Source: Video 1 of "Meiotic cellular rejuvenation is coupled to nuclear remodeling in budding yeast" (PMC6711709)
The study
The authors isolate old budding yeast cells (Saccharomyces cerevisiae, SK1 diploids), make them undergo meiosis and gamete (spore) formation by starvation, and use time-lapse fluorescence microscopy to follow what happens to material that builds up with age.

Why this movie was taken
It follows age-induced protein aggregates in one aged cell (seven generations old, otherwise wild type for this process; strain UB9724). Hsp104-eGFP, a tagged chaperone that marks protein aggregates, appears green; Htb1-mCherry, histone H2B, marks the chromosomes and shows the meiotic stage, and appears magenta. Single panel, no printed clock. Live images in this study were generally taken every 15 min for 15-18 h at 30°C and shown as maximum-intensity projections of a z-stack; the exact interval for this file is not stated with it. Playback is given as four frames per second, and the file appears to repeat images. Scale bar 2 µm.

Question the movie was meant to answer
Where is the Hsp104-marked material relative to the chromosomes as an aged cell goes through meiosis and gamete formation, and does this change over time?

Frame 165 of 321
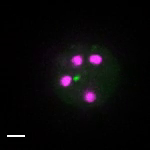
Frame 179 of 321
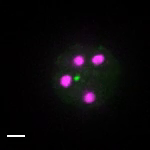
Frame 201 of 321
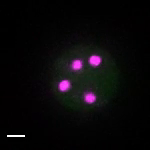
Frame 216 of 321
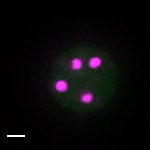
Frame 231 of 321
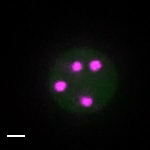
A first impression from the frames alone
Both Hsp104 bodies vanish in one image step and the diffuse signal becomes smooth, 14 images before the mother collapses. Seen: the compact focus is present at 179 and absent at 182. It does not return, the edge patch goes in the same step, and the granular background becomes even while all four nuclei stay compact. Established: vacuole rupture late in gamete formation releases proteases into the mother. Inference: a sudden loss of internal compartments fits better than slow chaperone-driven disaggregation. A further alternative is that only the marker left. Hsp104 binding depends on ATP, and a sudden fall in ATP or pH could release or quench the tagged chaperone while the misfolded protein persists. The movie cannot tell destruction of the aggregate from loss of its label.

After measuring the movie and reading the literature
Aged yeast's protein clump vanishes around vacuole bursting
In an aged yeast cell making spores, the labelled protein clump left outside the spores vanishes between two images about 15 minutes apart, which the source paper already reports and ties to bursting of the mother cell's vacuole; the movies do not show whether the clumped protein itself is destroyed or only loses its label.

When an aged yeast cell makes spores, it leaves its Hsp104-marked aggregate outside them. The first reader noted that this focus and a small edge patch vanish together, and asked whether the aggregate is destroyed or only loses its label. That question needs a tag on the aggregated client, and no movie has one.

The main loss is real, in one cell. The focus holds at about 3,400-3,500 units in images 22-24, is at background in image 25, and does not return before the mother collapses 14 images later; nuclei and cell size are unchanged. Stage matching with Fig. 1B suggests 15 min per image. The diffuse signal becomes more even in the same step. Two measurements go against a wholly sudden event: the edge patch had already lost about two thirds of its signal, and the focus was some 40% weaker than in anaphase II.

This movie has no vacuole marker, so lysis is inferred from siblings. In the one movie with both markers, Video 13, the last of the focus goes in the image in which the vacuole membrane goes; in Video 10 the focus goes in one step. Nup170 is lost abruptly in Videos 12 and 4. Excluded material is thus lost in 4 of 4 other movies. In the one natural control, Video 11, an aggregate trapped inside a spore outlasts both the change in the mother and her collapse.

Lysis is not shown to be the sole trigger. Video 13's focus fell by more than half before it. In the paper's 100 cells, 48 were scored clear 15 min before membrane loss, 51 at the lysis image itself and 1 later. Early leakage, ordinary autophagy or chaperone action could contribute; none is tested here.

A pH quench is unlikely: diffuse eGFP does not dim, and mCherry foci are lost in 2 of 2 movies. A fall in ATP, or clipping of the tag with the client left behind, remains untested. The diffuse signal is kept and rises, and the free-GFP blots concern nucleoporins only, but nothing favours survival of the client.

The source paper reports the disappearance with this movie and montage and ties it to vacuolar lysis. The delay to collapse is 14-16 images in 4 of 6 movies, but longer or unseen in 2, so it is no timer. I did not open Figs 4 and 9. This is an ordinary, already reported event with a fair, untested caveat about the marker.

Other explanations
1) Lysis occurs but the tag leaves or is clipped off and the client persists: about 20%, a sub-case of the best explanation. Needed test: client tag; not available in any movie. For: diffuse tag signal is kept and rises; the paper says GFP resists vacuolar proteases, and its free-GFP blots are for Nup84/Nup170, not Hsp104. Nothing favours it over destruction. 2) Quenching of eGFP by a pH fall: under 5%. Diffuse eGFP does not dim at the step; mCherry foci also go in 2 of 2 movies (10, 13), mCherry being less acid-sensitive (established). 3) ATP fall releasing Hsp104: about 5-10% as sole cause; no ATP readout. Video 11 does not exclude it, because spore cytoplasm is separate. 4) Gradual loss before lysis (chaperone disaggregation, ordinary autophagy or early leakage): under 10% as the main route for the final step here, which follows three flat images; but as a contributor it is open, given 48/100 cells early, Video 13's dimming and the weakening here. 5) Drift out of the z-stack: about 2%; 8 sections 1 um apart, no return for 13 images, nuclei sharp; raw planes not available. 6) Bleaching, splice or rescaling: about 1%; nuclear and diffuse signal continuous.

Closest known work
PMC6711709 (source; opened in parts) is the nearest: same event, strain and movie, plus vacuole marker and n = 100 timing. What is left as new: nothing established; only the untested question whether label or client is lost. PMC13720134 (2026; opened only at matching passages): states that drug inhibition of bulk autophagy prevents clearance of age-associated Hsp104 foci during gametogenesis and also blocks its completion; same readout, different route, not a time-resolved loss. PMC7529410 (2020; opened, no text match for Hsp104, vacuolar lysis or mega-autophagy): ESCRT-III and NPC sequestration, upstream. PMC6206407 (search result only): review of non-vacuolar roles of Pep4 and Prb1. Eastwood 2012 and Eastwood & Meneghini 2015 are known here only as cited by the source; not found by search.

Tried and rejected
PH quenching of eGFP: disfavoured by unchanged diffuse signal and 2 of 2 mCherry repeats. Mass balance (does focus signal enter the diffuse pool?): uninformative; the focus is about 3% of the cell's summed display signal, and drift between images is of that size. Fixed delay from loss or lysis to mother collapse: 14, 16, 15 and 15 images in Videos 1, 10, 11 and 4 looked like a timer, but 2 of 6 movies go against it: Video 13 shows no collapse in its 21 remaining images and the central cell of Video 12 collapses between frames 380 and 420, more than 20 images after loss. Dropped. The automatic jump test also missed Video 12's events and flagged several unrelated jumps in Video 4, so those two rest on the spot measure and on viewing.

